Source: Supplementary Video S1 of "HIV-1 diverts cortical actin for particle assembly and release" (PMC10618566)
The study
The authors ask whether the actin network under the plasma membrane influences assembly and release of HIV-1, whose particles are built from the viral protein Gag. They use infected CD4 T lymphocytes and cell-free model membranes.

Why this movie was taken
It belongs to the model-membrane part. There are no cells. A flat supported lipid bilayer on glass (egg PC, brain PS, brain PI(4,5)P2, and a biotinylated lipid used to anchor actin when actin is added) contains a small amount of fluorescent PI(4,5)P2 (Atto647N), shown in red. Purified recombinant HIV-1 Gag is added to the buffer above; for this type of experiment the text gives 250 nM. Gag is not shown in this red channel. The description mentions no actin, so the bilayer is probably actin-free, but this is not stated. Single panel, 313 frames; frame interval, total time, exact moment of Gag addition and scale are not given. The last frame is filled only in its upper part; the rest is black.

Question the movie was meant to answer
Does the distribution of labelled PI(4,5)P2 in the membrane change over time after Gag is added, and if so how?

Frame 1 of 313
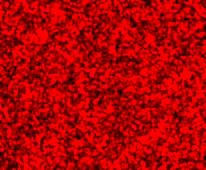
The system is a bare membrane standing in for the inner face of a T cell's plasma membrane: a fluid bilayer on glass, with PC as neutral matrix and PS and PI(4,5)P2 supplying negative charge. A trace of Atto647N-PI(4,5)P2 reports where this lipid sits. In other work, Gag docks through the basic patch of its matrix domain, which binds PI(4,5)P2 headgroups, and a natural Gag adds a myristate that inserts into the bilayer. The companion two-colour movie of this same field names its protein as myr(-)Gag, so docking here must rely on charge, PI(4,5)P2 binding and multimerization. In other work, multimerizing Gag, even without myristate, clusters PI(4,5)P2 beneath it on such membranes (PMC5180241). The experiment asks whether Gag alone, without cell machinery and probably without actin, can gather a lipid that would otherwise diffuse freely.

For now, labelled PI(4,5)P2 is spread across the whole membrane, with no discrete bright clusters standing clear of their surroundings. The fine grain is probably mostly detection noise, stretched by the display. A few broader patches look slightly richer, but one frame cannot tell whether they are real enrichment, uneven bilayer or chance. Gag is not shown here; in the companion Gag channel the field is equally free of spots, so I take this as the state before Gag assembles on the membrane.

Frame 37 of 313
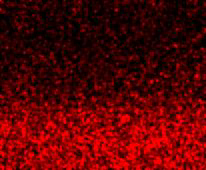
The membrane keeps its PI(4,5)P2 spread out throughout this interval. Up to frame 36 the lipid shows no progressive gathering and its overall signal falls only about 2%: the fine grain reshuffles from frame to frame, as detection noise would, while some broad, slightly richer patches and darker lanes recur in the same places. That makes a mild, fixed unevenness of the bilayer or its label more likely than chance, and it gives a baseline for judging later clusters.

At frame 37 labelled PI(4,5)P2 seems to vanish from half the membrane, but the loss is graded along the scan direction and the last-scanned part is nearly as bright as before. A lipid drained by Gag should reappear concentrated elsewhere, and it does not. The faint signal in the companion Gag channel of the same field drops in the same lines, so both channels lost the membrane together. More likely the membrane left focus and returned during a line-by-line scan, perhaps jolted by pipetting. That could be the Gag injection, which is a guess, but no Gag spot appears on the membrane with it.

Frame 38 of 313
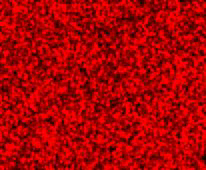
The membrane has kept its PI(4,5)P2: one frame after the apparent loss, labelled lipid again fills the whole field at about its earlier level, with no gradient left along the scan direction. Had the lipid really been stripped or drained, it would have had to flow back from the neighbouring bilayer, probably leaving a slope or a dimmer donor region, and neither is seen. The recovery therefore strengthens the reading of a brief loss of focus.

No PI(4,5)P2 cluster accompanies the return. A compact bright spot in the recovering part of frame 37 does not persist as a distinct spot, so it was probably noise. If Gag entered with the disturbance, which remains a guess, it has not visibly reorganized the lipid yet. That would be expected if Gag must first reach the bilayer, bind and build up enough to multimerize; scattered Gag molecules holding a few lipids each would not show at this resolution.

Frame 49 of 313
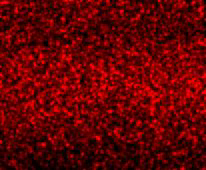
The membrane most likely still holds its PI(4,5)P2 in a spread-out state. Through frame 47 the labelled lipid stays at about its earlier level, with only the reshuffling grain and no cluster that grows or persists. So if Gag entered at frame 37, it has gathered no visible lipid in the ten frames since.

At frame 49 the labelled PI(4,5)P2 dims throughout, but in bands along the scan direction: weak in the first-scanned part, partly restored midway, weakest in the last lines. Gag capturing lipid would leave compact rich spots, and neither bleaching nor extraction would readily give such bands. A membrane moving in and out of focus while being scanned line by line explains them better, as at frame 37. A second disturbance makes it less certain that frame 37 was the Gag addition: either could be, or both could be handling or drift. Whether the signal returns in full will test this.

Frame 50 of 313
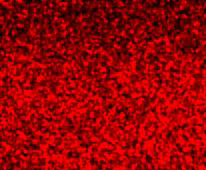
The membrane has kept its PI(4,5)P2 through the second disturbance as well. Labelled lipid is still weak where frame 50 begins scanning, then strengthens steadily and is strong across the last-scanned half, including the region that was dimmest at the end of frame 49. If the scan runs in the direction assumed so far, the dim end of one frame continues into the dim start of the next, so this is one dip and recovery in time rather than a pattern in the bilayer. Return to focus explains that best. Lipid flowing back after real depletion would have no reason to follow the scan lines.

Gag still leaves no recognizable mark on the lipid. Clustering would enrich compact spots at the expense of their surroundings, whereas here the signal rises broadly, and the coarser bright patches in the recovered part cannot be told from grain in a single frame. Whether this dip marks Gag addition remains open; the useful test is whether any patch now persists.

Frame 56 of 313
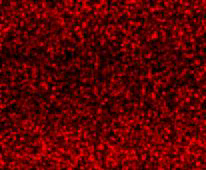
The membrane came back from the second disturbance with its PI(4,5)P2 still spread out, and Gag, if present, has not visibly gathered it. In frames 51 to 54 labelled lipid is strong across the whole field. The coarser patches flagged at frame 50 shift from frame to frame and none persists as a compact spot, so they were probably grain. Any Gag already bound is too sparse, or its assemblies too small, to show.

A third dip then begins. The signal weakens through frame 55, mostly toward its last-scanned lines, and in frame 56 it starts partly restored, falls again before midway, and climbs toward the end. Lipid captured by Gag could hardly fade and return in bands along the scan, so I again favour the membrane wavering in focus. Three such episodes at irregular intervals suggest repeated handling or an unstable focus, so these dips cannot date the Gag addition.

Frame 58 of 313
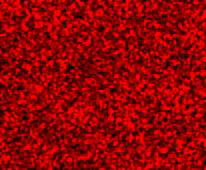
The membrane emerges from the third disturbance with its PI(4,5)P2 still in place and still spread out. Labelled lipid is weak across nearly the whole field in frame 57, with only a faint recovery midway through the scan, and is back across the whole field one frame later, though still about 15% below its earlier level. Broad loss and return this fast argue against Gag capture, which should build up locally and last, and against bleaching, which would need fresh lipid to flow in from outside the field. The faint signal in the companion Gag channel falls and returns with it, so wavering focus remains the best reading. The level now jumps between the end of one scan and the start of the next, so the movement must be quick or fall between scans.

The coarse bright patches in frame 58 have no matching spots in the two frames before, so they are probably grain. No Gag spot is visible on the membrane either, so three disturbances have passed without detectable assembly.

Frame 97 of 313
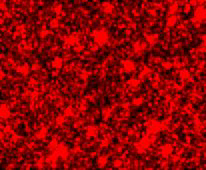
The membrane is now gathering its PI(4,5)P2 into discrete clusters, the first lasting reorganization in this movie. The lipid first finishes recovering from the last dip, reaching its earlier level by about frame 59, and is still without compact clusters at frame 70. From frames 72 to 73 compact rich spots appear, among them the right member of the upper-middle pair, the left-edge spot and the lower-left spot, and they hold their places while many others join by frame 97. Detection noise would not persist like this.

Gag is at these spots. In the companion Gag channel of the same field, the first spots appear at about frames 71 to 73 in the same places as the earliest lipid clusters, within a frame or two of them, and rise to about 40 by frame 97. Once Gag multimerizes, each assembly presents many basic matrix patches, so PI(4,5)P2 diffusing in is probably held longer than a single Gag could hold it. The earliest Gag spots show no preference for the faint richer patches seen before, but later ones tend to form on them. The right-hand cluster was such a patch before Gag reached it, so some clusters probably build on a pre-existing unevenness of the bilayer.

The whole field also dims by about 15%, starting as Gag arrives. The lipid signal had barely fallen in the 70 frames before, so steady bleaching alone does not explain it. In other work, Gag assembly on supported bilayers quenched labelled PI(4,5)P2, though with a different dye (PMC5180241).

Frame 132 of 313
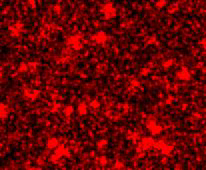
The membrane adds Gag to its PI(4,5)P2 clusters, which mostly stay nearly immobile while the lipid between them thins out. The upper-middle pair, the left-edge spot, the right-hand spot and the lower-left pair stay in place throughout, whereas freely diffusing lipid would have dispersed. In the companion Gag channel these same spots keep brightening, and the number of Gag spots rises to about 50 near frame 120 before easing. The clusters are therefore still accumulating Gag, and each lipid may still exchange with its surroundings.

The population is not fixed. A spot right of centre fades by frame 109, and the strong one at the upper-right corner persists to frame 126 but is gone at 132; Gag leaves both places too, so whole assemblies moved off, detached or dissolved. A small group below centre becomes distinct late, with Gag in it.

The clusters stand out more and more from their surroundings, but their brightest parts reach the top of the display, so the lipid they gain cannot be measured. The whole field loses about a quarter of its signal, more than the visible clusters gain. Moving lipid into clusters cannot by itself account for that; quenching by Gag too finely spread to resolve, or bleaching of trapped lipid that is no longer replaced, are possible reasons.

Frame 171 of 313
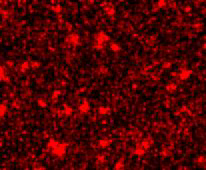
The membrane is now mostly holding its PI(4,5)P2 clusters, as Gag delivery slows. The upper-middle pair, the left-edge spot, the right-hand spot and the lower-left pair all last to frame 171. The companion Gag channel shows Gag in each of them, levelling off for most, and resolves the lower-left pair as two touching assemblies even where the lipid looks like one patch.

Other clusters are less stable. The large lower-right group loses its brightest member by about frame 145, leaving a smaller remnant, and the spot above it weakens and is gone by about frame 160. A small spot becomes distinct beside the upper-middle pair from frame 151 and wanders, and another near the row below centre wanders further. Both carry Gag and PI(4,5)P2 together, so "nearly immobile" fits only some clusters; small assemblies drift in the fluid bilayer.

The lipid between clusters keeps dimming, by about a quarter over this interval, and several clusters weaken in PI(4,5)P2 while their Gag stays strong and sharp. Slow defocus or break-up of the assemblies should have dimmed Gag as well. Bleaching or quenching of the labelled lipid, or its gradual release from stable Gag, fits better.

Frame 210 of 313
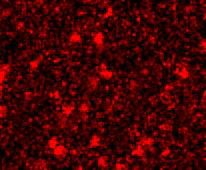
The membrane now holds two kinds of PI(4,5)P2 cluster, anchored and mobile. The upper-middle pair, the left-edge and right-hand spots and the lower-left pair keep their places to frame 210 despite flicker in the lipid, and Gag stays at each of them, so their scaffolds remain stable.

The small spot beside the upper-middle pair wanders to below the right-hand member and stays there. Its lipid is no longer separate at 210, but the companion Gag channel still shows it as a distinct assembly just below its neighbour, so it has neither merged nor dispersed. A second mobile spot, from near the row below centre, climbs between frames 170 and 203 and comes to rest against a small stationary cluster near the centre. The two then form a loose central pair, still resolved as two Gag spots at 210.

Since neighbours stay put, this is not stage drift; whole assemblies diffuse in the fluid bilayer, carrying or continually exchanging PI(4,5)P2. Larger ones may be slowed by more lipid contacts or by the glass. The fluorescence between clusters is still falling, while Gag in the field is nearly level, so this is rearrangement and retention rather than strong growth.

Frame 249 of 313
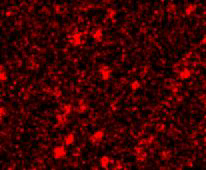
The membrane still holds its PI(4,5)P2 in clusters, but even long-lived ones are not permanently anchored. The upper member of the lower-left pair sits at its partner's upper left through frame 229, then slides over the top, and by 249 lies clearly separated on the upper right, while the partner stays put. Gag moves with the lipid, so the assembly slides on the bilayer as a unit and its link to the partner was probably loose.

The small companion of the upper-middle pair is again a distinct lobe beside the right-hand member at frames 217 and 223, then is lost from both lipid and Gag by 229, having merged or left. The central cluster nearly vanishes in lipid at 243 and returns, but its two Gag spots stay strong throughout, so that dimming was flicker in the lipid signal, not disassembly. These two assemblies change spacing, close at 229 and apart at 243, without fusing: contact alone apparently does not join their lattices.

The lower-right group weakens in lipid by 249 while its main Gag spot remains, and a faint spot right of centre becomes distinct. Gag in the field is level, so this is turnover and rearrangement without clear net accumulation.

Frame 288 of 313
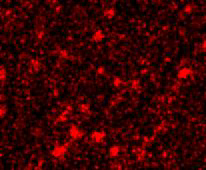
The membrane keeps its PI(4,5)P2 in clusters, but one of the most durable has now come loose. The left member of the upper-middle pair, fixed for well over a hundred frames, lies slightly higher at frame 275 and then leaves. A compact spot carrying both PI(4,5)P2 and Gag appears below its old place at 277, is farther along at 278 to 280, and is probably the one seen nearby again at 285 to 286. It therefore most likely detached from whatever held it and now diffuses as a whole, much faster than before, rather than dissolving; its blur in other frames fits movement during the scan. Its partner stays fixed.

The mobile member of the lower-left pair keeps sliding away from its partner through the interval. A faint bridge of lipid and Gag extends between them, so they look joined around 255 to 281, but they do not meet; by 288 their separation is clear. The weakening of its lipid near 275 to 281 is not matched by Gag, which stays strong. At 288 the central cluster again shows its two members, the second at the lower right of the first; they are long-standing neighbours, not the products of a split.

The right-hand and left-edge clusters hold their positions with Gag in them. Overall, turnover and movement continue without clear net gathering.

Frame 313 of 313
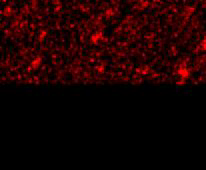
The membrane ends the movie with its PI(4,5)P2 still clustered and the clusters still turning over. The right-hand cluster and the surviving upper-middle member hold their places to the last frame. The lower-left anchor and the original left-edge cluster do so to 312, with Gag in all of them, so these scaffolds remain stable. A younger cluster higher on the left edge, in place since about frame 168, shifts inward at 295 to 296 and is gone by 298: it came loose intact and then left view. The mobile member of the lower-left pair stays on the upper right through 307, then slides to directly above the anchor by 311; Gag follows it through every step, so it is the same assembly. The lower-right member of the central pair is seen to about 308, then lost, while the other stays.

Scanning stopped partway through frame 313, so the black part is not lipid loss. Overall, PI(4,5)P2 went from spread out to lastingly clustered as Gag appeared on the membrane at about frame 71 to 73. The companion Gag channel of the same field places Gag in these clusters, which makes Gag the likely scaffold; without a Gag-free or multimerization-defective control, cause is still inferred.

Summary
The bilayer imitates the inner face of the plasma membrane. In other work, Gag's basic matrix domain binds PI(4,5)P2, and multimerizing Gag clusters this lipid even without myristate (PMC5180241). Two companion movies come from the same field and frames and show Gag, described as myr(-)Gag. Here labelled PI(4,5)P2 begins spread out, with mild, fixed unevenness (frames 1–36). Around frames 37, 49–50 and 55–58 its signal dips and returns in bands along the scan; the Gag channel dips too, so this is focus disturbance, perhaps from handling, not lipid loss. At about frames 71–73 Gag spots appear, and compact PI(4,5)P2 clusters appear at the same places within a frame or two; about 40 Gag spots are present by 97 and about 50 by 120. Gag in them rises, then mostly levels off by about 150–170. From frame 72 the whole field dims, to about a third of its starting signal by the end, while clusters persist, drift or disappear. Some durable ones come loose and move as units: an upper-middle cluster at 275, an upper left-edge one at 295. Others hold their places to the end; frame 313 is incompletely scanned. Frame interval is unknown, so frame numbers are the only times available.

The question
Yes, the distribution changes: labelled PI(4,5)P2 goes from spread out (frames 1–70, apart from brief dips) to clustered (about 72–313), with frames 1, 97 and 210 showing the contrast. Several clusters recur in the same places for over 200 frames, which detection noise would not do. Gag arrives on the membrane as clusters form and occupies the lasting ones, so Gag assemblies are the likely scaffolds. This is coincidence in place and time, not proof of cause: the injection itself is undated, and no Gag-free or multimerization-defective bilayer is shown. Nor is net recruitment measured. Clusters stand out increasingly, but their lipid reaches the top of the display, and the field loses more signal than the clusters gain. Defocus does not explain the dimming, since Gag spots stay sharp and bright; quenching, or bleaching of trapped lipid, could. Local enrichment with Gag, then retention and turnover, is best supported.

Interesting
1. Gag and PI(4,5)P2 move together. A lower-left assembly slides around and away from its fixed partner after frame 229, and an upper-middle one fixed for over a hundred frames detaches at 275 and wanders. A central pair stays side by side from about 203 to 308 without fusing. Fairly sure for the motion, less so for why lattices do not join. Faster two-colour tracking with a capsid-dimerization mutant would test it.

2. Some clusters build on existing unevenness. The first Gag spots show no preference, but those present by frame 97 lie on patches already slightly richer in labelled lipid before Gag came; the right-hand cluster is one. The bias is clear, its basis is not: lipid patches, or extra or defective bilayer. In other work, matrix protein without myristate preferred free to clustered PI(4,5)P2 (PMC8262684), so the second is plausible. A neutral lipid dye in the same bilayer would separate them.

3. The lipid signal barely falls over 70 frames, then drops steadily as Gag accumulates. In other work, Gag assembly on supported bilayers quenched a differently labelled PI(4,5)P2 and slowed its recovery after bleaching (PMC5180241). Moderate confidence that Gag is involved, low on mechanism. Unsaturated intensities, fluorescence lifetimes and FRAP inside and outside clusters, with and without Gag, would separate quenching, trapped bleached lipid and real depletion.

